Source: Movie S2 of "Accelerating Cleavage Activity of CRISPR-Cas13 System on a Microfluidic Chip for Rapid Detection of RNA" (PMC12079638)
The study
The authors mix target RNA with Cas13a, its guide crRNA and a reporter in one straight microchannel (20 µm high) with a cation-selective hydrogel membrane at its centre. A voltage (60 V in the methods) produces ion concentration polarization, meaning an ion-depleted zone on the anodic side of the membrane, intended to concentrate charged molecules locally. They test whether this allows RNA detection without amplification. No cells are filmed.

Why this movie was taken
It is an example of the test on a long RNA, synthetic SARS-CoV-2 RNA (about 30 kb) at 1 copy/µL. Green is presumably the FAM reporter, which fluoresces after Cas13a cleaves it. The view is epifluorescence, probably of the channel on the anodic side, left of the membrane; channel walls and membrane are not labelled in the frames. Single panel; no clock or scale bar is visible in the frames supplied, and frame interval and scale are not stated.

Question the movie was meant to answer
Does reporter fluorescence change in the channel over time with this target RNA, and if so, when, where and how much?

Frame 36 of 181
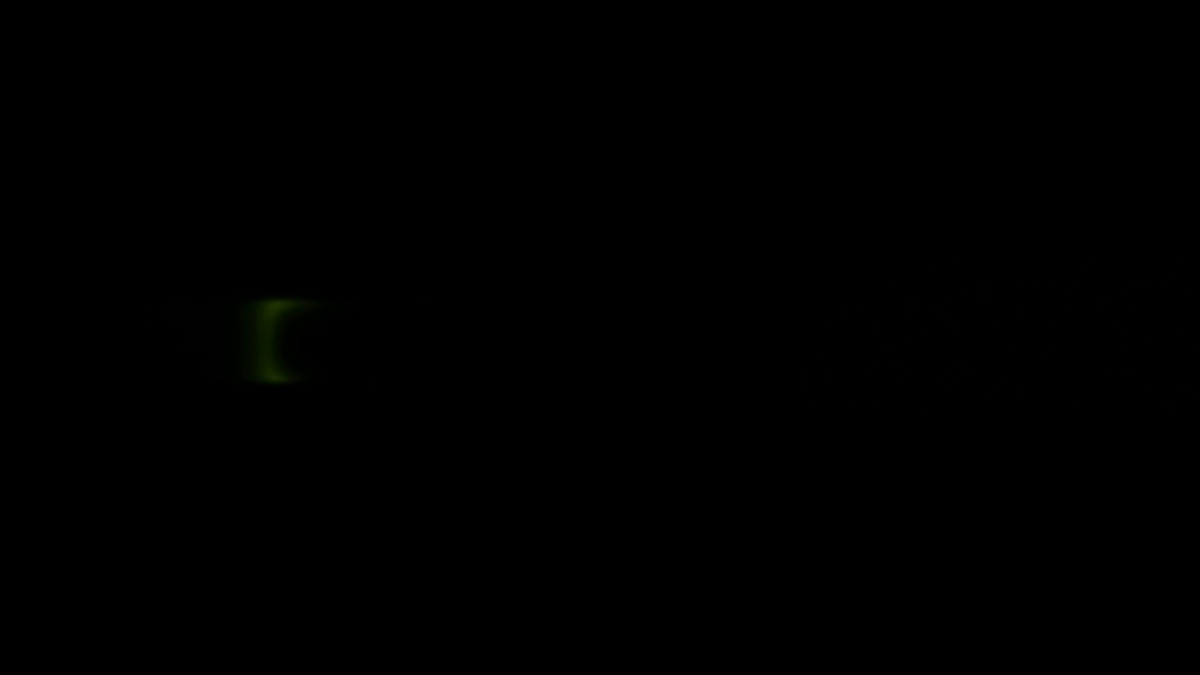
The system is a cell-free RNA sensor. Cas13a carries a crRNA that base-pairs with a matching stretch of the viral RNA. From other work, this pairing switches on the enzyme's HEPN nuclease, which then cuts nearby RNA indiscriminately. Cutting the reporter presumably separates FAM from a quencher, so a single bound target can release many fluorophores. Because target is scarce at 1 copy/µL, the device adds concentration. Cations cross the membrane, leaving an ion-depleted zone of strong field on its anodic side. Flow carries molecules toward the membrane while electrophoresis drives the negatively charged RNA and reporter back, and they should collect where the two balance.

The depletion front is already moving. A barely visible band of FAM-bearing molecules appears near the presumed membrane side by about frame 5 and travels away from it by roughly a quarter of a channel width per frame. It stays very faint until about frame 24, then brightens abruptly, its peak rising about fourfold by frame 36. The band bends, with both wall ends lying nearer the membrane and brightest. In related preconcentrators, wall flow toward the membrane and mid-channel backflow draw low-mobility molecules into such wall protrusions [PMC5739909], so the same probably happens here. The sudden rise could be early cleavage or faster collection of incompletely quenched reporter, and the movie cannot separate them without a no-target control.

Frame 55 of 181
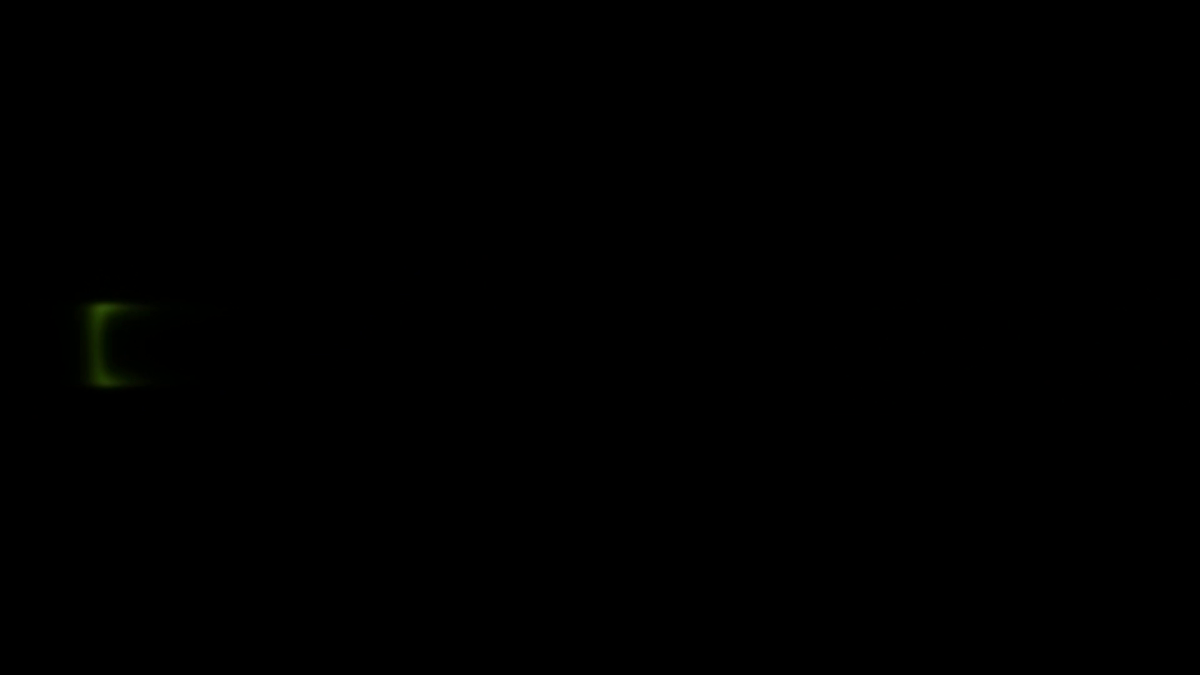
The depletion zone is growing, and its edge sweeps the FAM-bearing molecules away from the presumed membrane. The balance point described earlier is therefore a moving front at this stage, not a fixed trap. The band travels at a nearly steady pace until frame 47, then reverses abruptly, just as it nears the edge of view. The channel walls hold still during the outward run and start drifting sideways in the same frame as the reversal. Flow inside a channel cannot move its walls, so the stage was probably moved to keep the front in view, although some real retreat could be hidden in the travel.

The band also becomes narrower, by about a third in mid-channel, and its peak gets brighter, most strongly at the side walls. Its total fluorescence rises by about a third until frame 44 and then slips back slightly. The advancing front probably gathers reporter from the solution ahead of it, and later the steep field gradient mainly packs the molecules tighter. Such stacking could explain this gain without any Cas13a cleavage, although crowding should also favour target binding and cutting. The rise so far is not evidence of RNA detection.

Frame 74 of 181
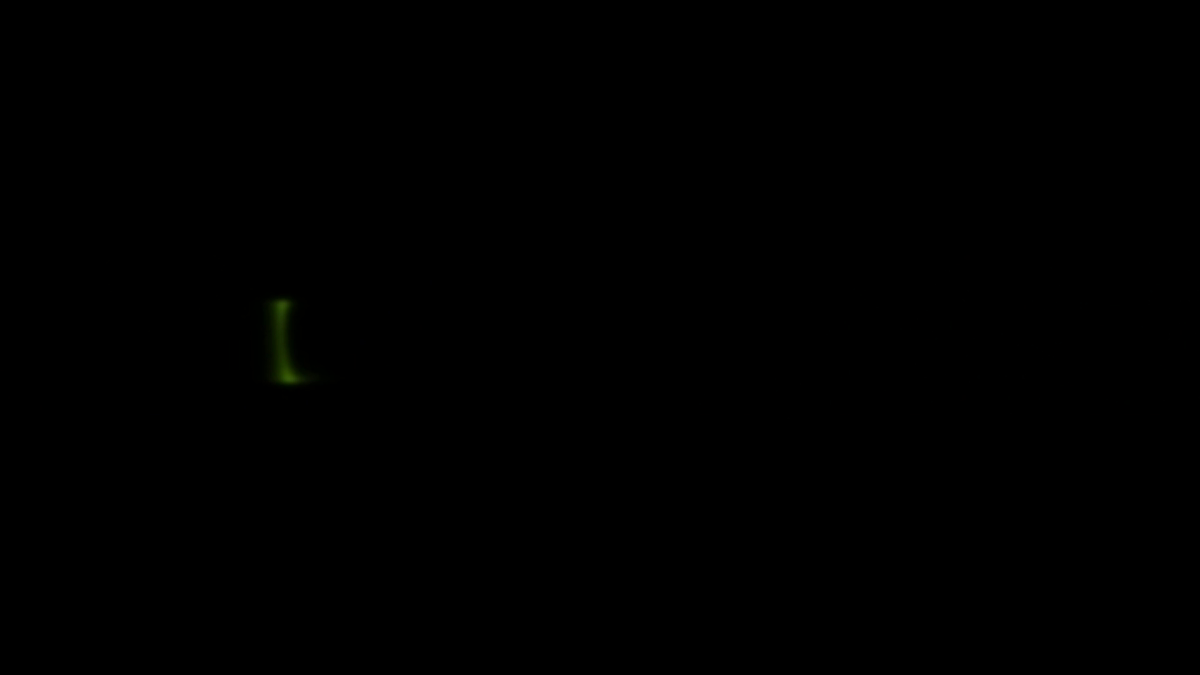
The FAM-bearing molecules stay trapped at the depletion edge and are repacked into a tighter plug. The apparent return toward the presumed membrane continues, speeding up gradually. Both side walls shift sideways together throughout, first slowly one way and then, around frames 64-72, back by nearly a tenth of the channel width. That points to the stage following the band rather than to a shrinking depletion zone, although a real retreat of the edge cannot be ruled out.

The change in the plug's shape does not depend on that question. The wall-hugging tails shorten, almost vanishing along one wall but persisting at the other, so the recirculating flow or field near the two walls is probably now unequal. Peak fluorescence rises modestly, mostly at the wall ends, with little gain in mid-channel, yet the total displayed FAM signal falls by about a fifth. Part of that fall probably comes from uneven illumination across the field and from dim tails dropping below the display's black level. The brighter peaks therefore come from drawing in the tails and narrowing the band, and this interval gives no sign of net reporter cleavage, though slow cleavage could be hidden within it.

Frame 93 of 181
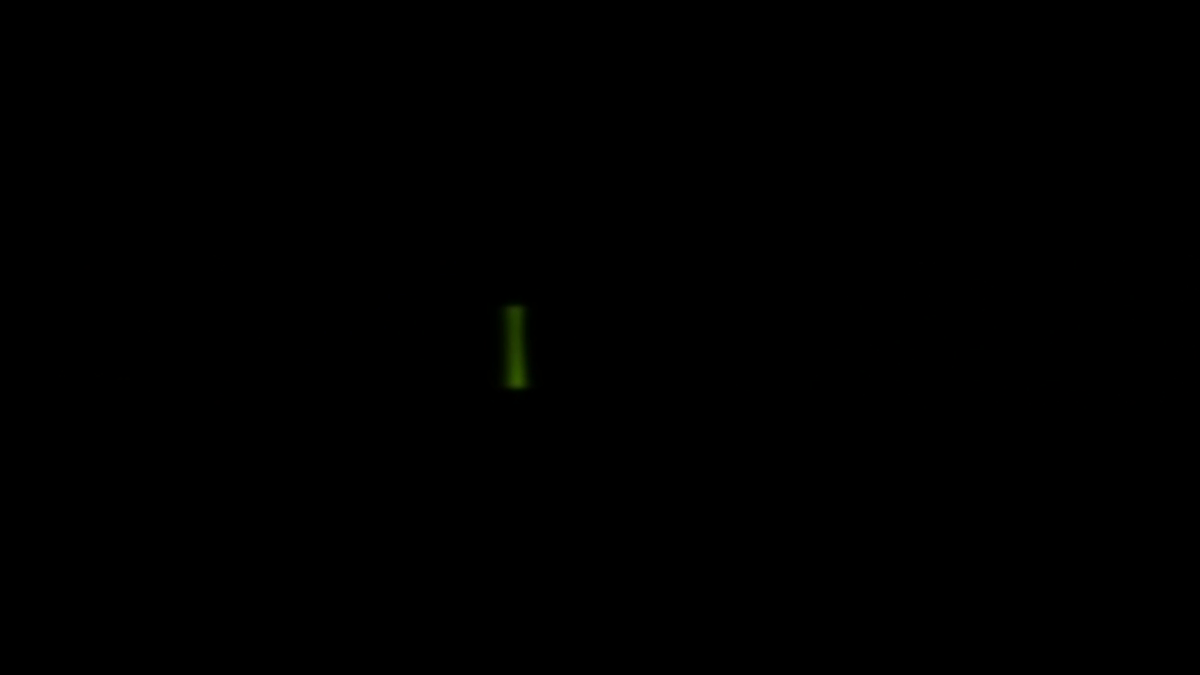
The trapped FAM-bearing molecules are redistributing across the channel, so the plug changes from a curved front into a nearly straight band. The remaining wall tail pulls in by about frame 87. Mid-channel fluorescence rises by nearly half, one wall end dims slightly and the brighter wall end gains little. Probably flow and field have become more even from wall to wall, with weaker recirculation dragging less reporter along the walls. The plug stays compact, so electrophoretic repulsion and flow still hold it together.

It keeps moving toward the presumed membrane at an almost constant speed. That could mean a shrinking depletion zone overtaken by flow, but both walls drift sideways together, mostly after frame 80. The walls stayed level while the band first ran outward along the channel, so a tilted channel does not explain the drift and stage motion fits better.

The total FAM signal dips until about frame 77 and then recovers, ending only modestly higher. Evening-out and continued collection can explain this. Slow Cas13a cleavage remains possible but not demonstrated.

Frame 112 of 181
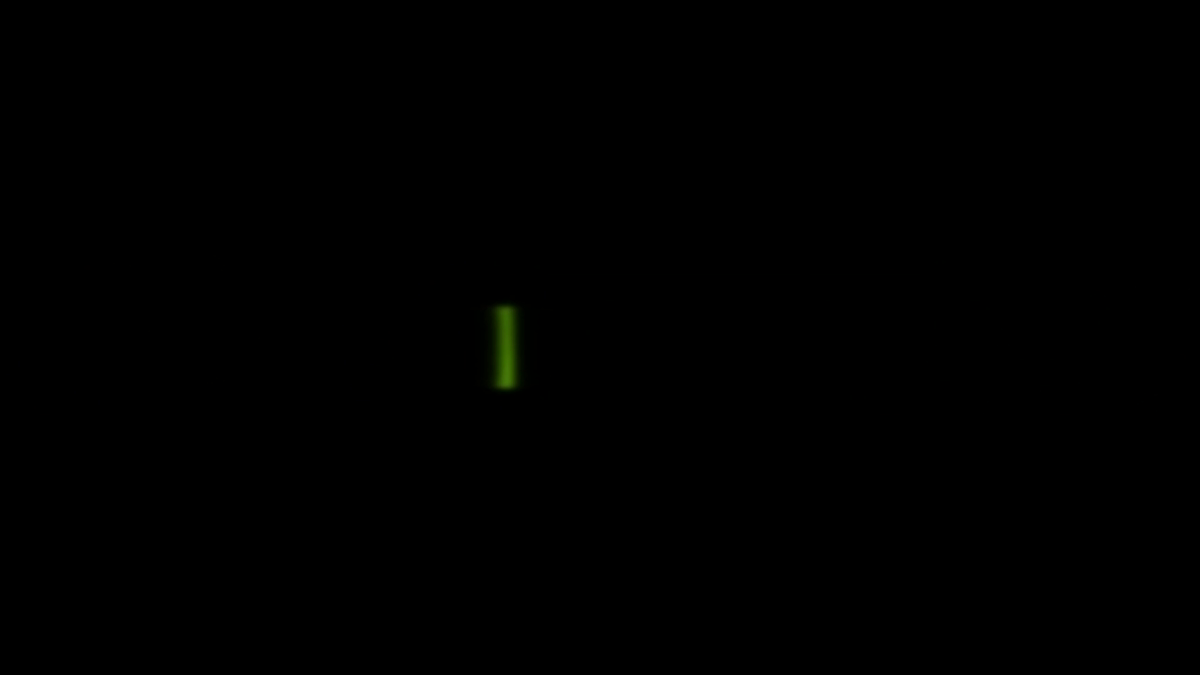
The trapped plug gains fluorescence while keeping its compact shape. Through about frame 99 it brightens little, then rises steadily along its whole length, leaving it clearly brighter by frame 112, with about half as much signal again as at frame 93. It does not narrow noticeably, and mid-channel gains as well as the wall ends, so tighter packing or redistribution no longer explains the rise well. The gain also holds when the plug passes the same part of the field in both directions, so uneven illumination does not explain it. The plug probably holds more fluorescent FAM, through continued collection, Cas13a cleavage of reporter, or both. The signal is now compatible with detection but does not prove it without a no-target control.

The plug also reverses abruptly at frame 100, near the middle of the view, then travels steadily away from the presumed membrane. The sideways drift of the walls stops at the same moment. A sudden switch with almost no change in shape, as the walls fall still, suggests that the stage stopped moving and the depletion front's own advance became visible. An expanding depletion zone would feed fresh reporter and enzyme into the plug.

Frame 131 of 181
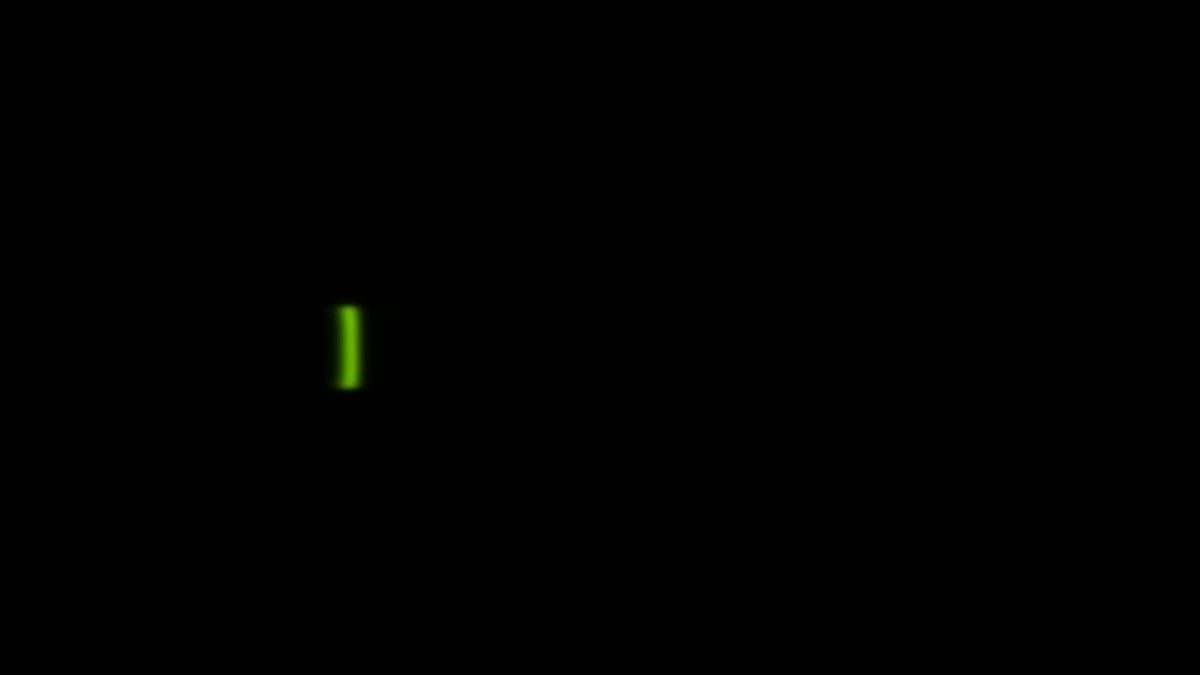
The trapped plug keeps gaining fluorescent FAM. Its brightness climbs steadily through the interval, from wall to wall and with almost no change in width, so tighter packing again explains little. Mid-channel now matches the wall ends. The gain, about 1.7-fold in total signal, is larger than in the early intervals, which fits Cas13a cleaving reporter that has accumulated in the plug, but continued delivery of reporter that is not fully quenched would also give a steady rise. Solution on both sides stays dark, so the detectable signal is confined to the plug.

The plug also travels away from the presumed membrane at nearly constant speed, about a tenth of a channel width per frame, while the side walls hold still. This fits a depletion zone that is still expanding and sweeping up more solution, at less than half its early pace, though stage motion exactly along the channel is not excluded. A channel only 20 µm high probably holds well under 1 µL, so at 1 copy/µL any target must probably arrive with reservoir flow. A no-target control is still needed.

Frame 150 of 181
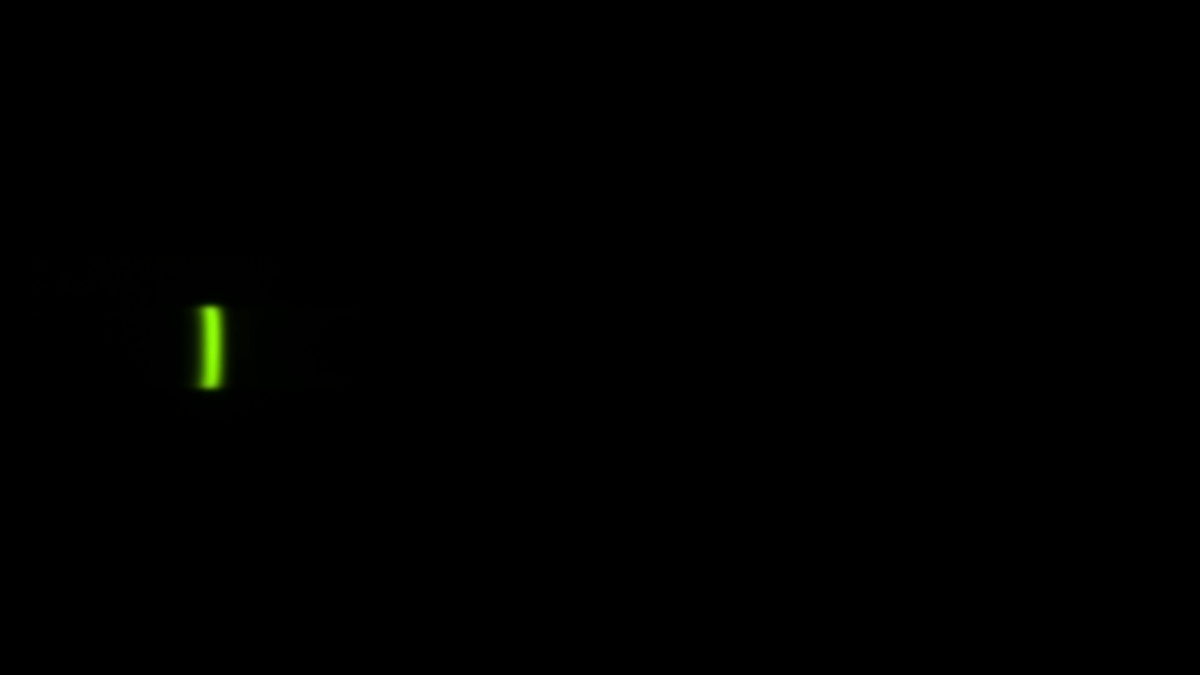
The trapped plug is accumulating fluorescent FAM strongly, with about a one-and-a-half-fold gain in displayed brightness over this interval. The core rises steadily until about frame 148 and then reaches the display limit, while the plug's total signal is still climbing, so the plateau does not show that reporter is running out. Mid-channel is now as bright as the wall ends and the plug's width hardly changes, so the total signal is growing rather than being repacked. Cas13a cleavage in the crowded plug fits, as does continued stacking of partly quenched reporter.

The plug still travels away from the presumed membrane at nearly constant speed, and behind it lies only a very faint tail, around one percent of the plug's brightness. This fits an expanding depletion zone sweeping molecules ahead of it with little leakage, or steady stage motion. The plug's bend remains slightly opposite to the early one, with mid-channel lying nearest the membrane, so flow toward the membrane is probably no longer fastest along the walls.

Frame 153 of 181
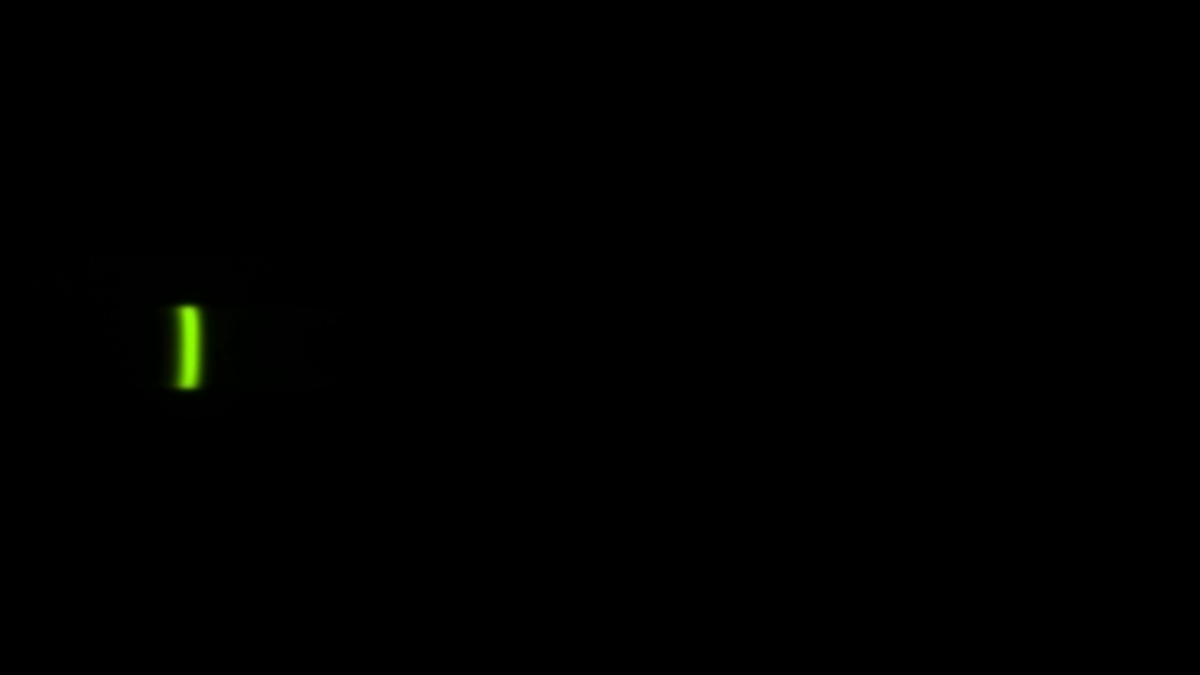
The system continues in the same state over this very short interval: the depletion edge keeps the FAM-bearing molecules in one compact plug, which moves away from the presumed membrane at nearly constant speed. The plug keeps its slight bend, with mid-channel still nearest the membrane, so the balance between flow and electrophoretic repulsion seems stable across the channel. Such rigid travel fits an advancing depletion edge but still cannot exclude stage motion.

The plug is still gaining FAM signal. Its core is at the display limit and cannot report a rise, but its total signal climbs by about four percent over these three frames and the bright part of the plug widens slightly. Because the core is clipped, the true gain is probably larger. That fits either Cas13a cleavage or continued reporter delivery, and it does not help separate the two.

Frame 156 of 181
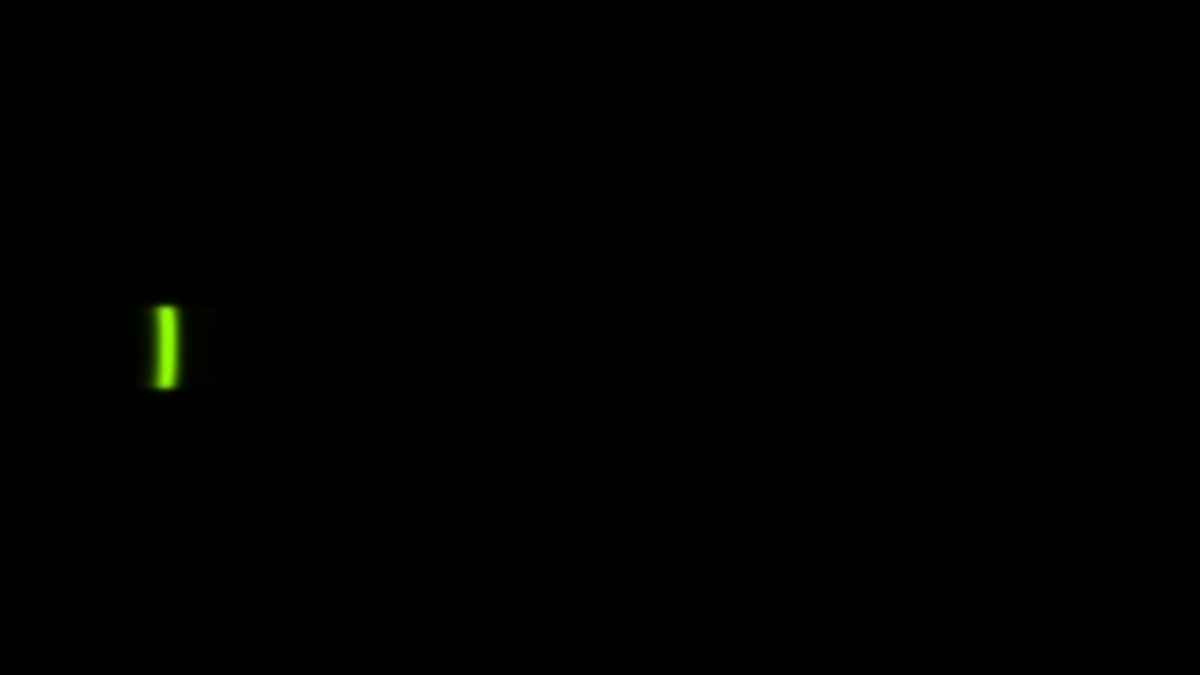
The system stays in the same state: the depletion edge still holds the FAM-bearing molecules in one compact plug, which keeps moving away from the presumed membrane by nearly equal steps in each frame. The plug's bend perhaps relaxes a little, but no more than frame-to-frame variation, so the balance of flow and electrophoretic repulsion across the channel remains steady. Its membrane-facing side is slightly sharper than its leading side, which would fit a steep field gradient at the depletion edge pushing stragglers forward, while molecules spread more easily ahead of it.

FAM signal keeps rising, though slowly. The saturated core cannot report a further rise, but the plug's total signal grows by two to three percent and its bright part widens very slightly. The plug is therefore still taking up fluorescent FAM as it travels. These few frames cannot separate slow Cas13a cleavage from continued reporter stacking, or front advance from stage motion.

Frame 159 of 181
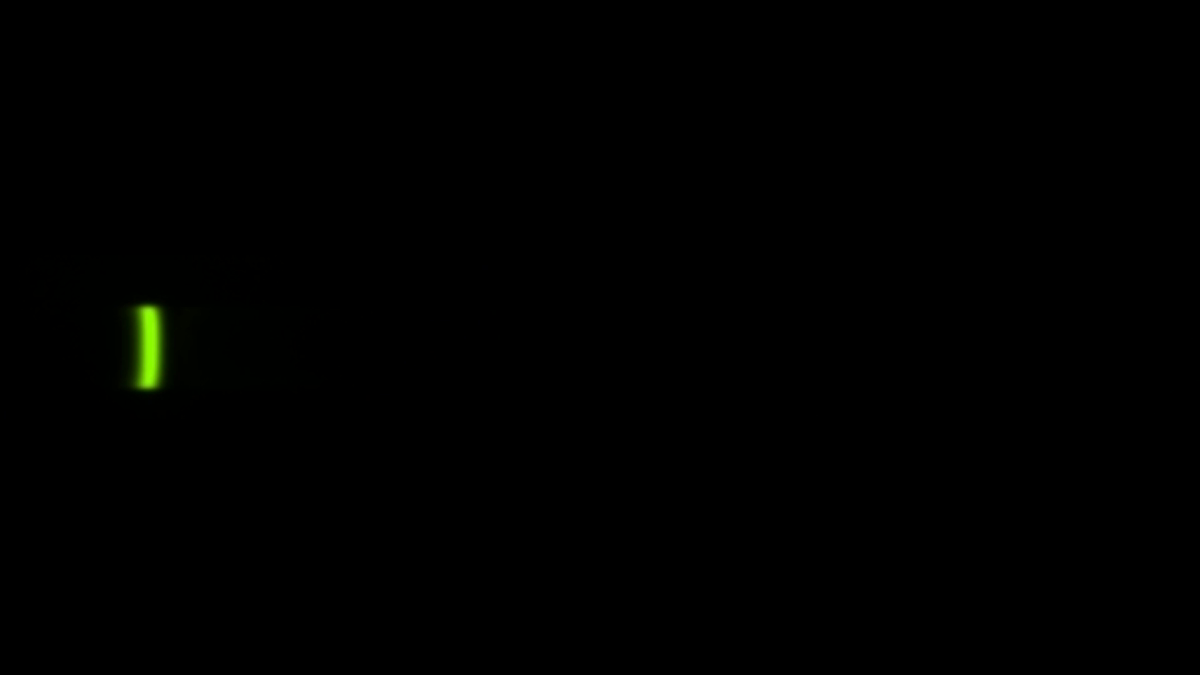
The system stays in the same state: the depletion edge holds the FAM-bearing molecules in one compact plug, which keeps moving away from the presumed membrane. Its steps are less even than before, with a shorter one in the middle, but the average pace is little changed. One short step could be a brief fluctuation in field or flow, or just uneven frame timing or stage motion, so it is not evidence that the front is stalling.

The plug keeps its bend and its sharper membrane-facing side, so the balance between flow and electrophoretic repulsion still holds from wall to wall. FAM signal rises by about two percent in total, with the core still at the display limit and the plug very slightly wider, so uptake of fluorescent FAM goes on slowly. On the membrane side a faint tail of around one percent of the plug's brightness stretches back within the channel for about one and a half channel widths. If it is not glare, a little fluorescent material escapes the trap or is drawn back. Cas13a cleavage and reporter stacking remain unresolved.

